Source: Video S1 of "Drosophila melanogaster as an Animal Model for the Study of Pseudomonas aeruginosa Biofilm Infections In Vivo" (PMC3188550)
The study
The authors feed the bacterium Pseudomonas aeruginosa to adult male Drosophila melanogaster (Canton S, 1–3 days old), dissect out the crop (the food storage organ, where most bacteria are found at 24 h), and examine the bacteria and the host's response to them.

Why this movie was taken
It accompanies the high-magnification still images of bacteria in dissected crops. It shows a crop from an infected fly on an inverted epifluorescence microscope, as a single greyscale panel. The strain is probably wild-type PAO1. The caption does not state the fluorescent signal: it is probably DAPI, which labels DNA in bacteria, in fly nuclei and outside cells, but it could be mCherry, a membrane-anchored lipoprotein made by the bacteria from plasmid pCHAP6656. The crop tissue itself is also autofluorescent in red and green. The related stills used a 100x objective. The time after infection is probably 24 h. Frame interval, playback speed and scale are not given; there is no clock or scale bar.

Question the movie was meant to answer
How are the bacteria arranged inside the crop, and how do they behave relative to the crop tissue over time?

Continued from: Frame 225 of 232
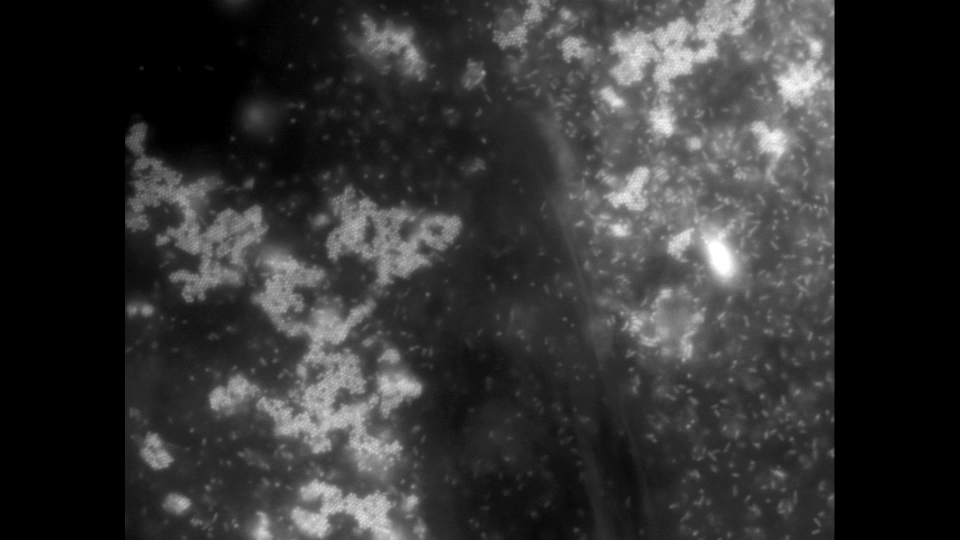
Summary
In the crop, *P. aeruginosa* lives as two populations. One forms branching patches of tightly packed, nearly hexagonal dots, probably rods standing on end. The other consists of single rods between the patches, which turn over without shared drift. Their turnover is partial: in the spindle-side field about four in ten positions are still occupied in the next picture, against about one in ten by chance. The crease, the spindle (perhaps a fly nucleus) and the rod-fringed round body stay put throughout, so the crop wall is not contracting enough to carry the bacteria.

The movie is 33 still pictures, each held for about seven frames, and it is not in time order. Frame 176 joins onto frame 57, and frame 225 onto frame 127: patches and even single rods match across these joins as well as between consecutive pictures. The stretches 183–232, 127–182 and 57–126 therefore form one continuous record, with change running through them in that sequence or exactly backwards. The jumps at 57, 127 and 183 in playback are not sudden remodelling. The first eight pictures (1–56) belong to a separate period, beyond a real gap and nearest to the frame 120 end; frame 1 itself fits best beside frame 50. Along this record a slanted bar becomes a wedge, then a blunt Y, then a Y with a broader arm, and the open neck between two large patches closes by frame 120. Read the other way, they come apart. The overall signal rises by about 5% from frame 183 to 120, so growth or attachment fits one direction and photobleaching with cell loss fits the other. Elapsed time is unknown.

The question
The movie answers partly. The arrangement is clear: packed, single-layer-like patches, smaller and deeper-looking clusters, rods fringing round bodies, and scattered single rods (frames 1, 120, 225). Behaviour is clear in outline. Patches stay with the tissue and change slowly at edges and necks (frames 57–120, 183–225), while single rods turn over between pictures independently of the wall, many lingering for at least one interval.

The movie does not show matrix, wall attachment, the direction of remodelling, or any rod followed into or out of a patch. Biofilm is therefore plausible but unproven, and swimming is not separated from Brownian motion. PAO1 swims at about 24 µm/s elsewhere [PMC7820011], so lingering rods are probably not swimming freely, unless the pictures were taken in very quick succession.

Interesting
1. The packed rods probably stand upright, with dots about as wide as single rods and elongated rods splaying from edges. Polar attachment and crowding could produce this. I am fairly confident of the orientation, less so of its cause. Confocal stacks with a membrane stain, and pilus or flagellum mutants, would test it.

2. Remodelling concentrates at thin necks and small clusters while broad patches persist (compare 183, 127, 57 and 120). Patch cohesion may depend on the number of neighbour contacts. I am confident of the pattern, but not whether cells are gained or lost. Time-stamped imaging, with and without matrix-deficient strains, would test it.

3. Single rods are denser on the spindle's side of the crease, and some fringe round bodies there. A fold could shelter fluid, or host cells or food particles could offer surfaces. I am confident of the asymmetry in this field, but its cause is a guess and depth may contribute. Optical sections of several crops, with host-cell and food markers, would distinguish these.

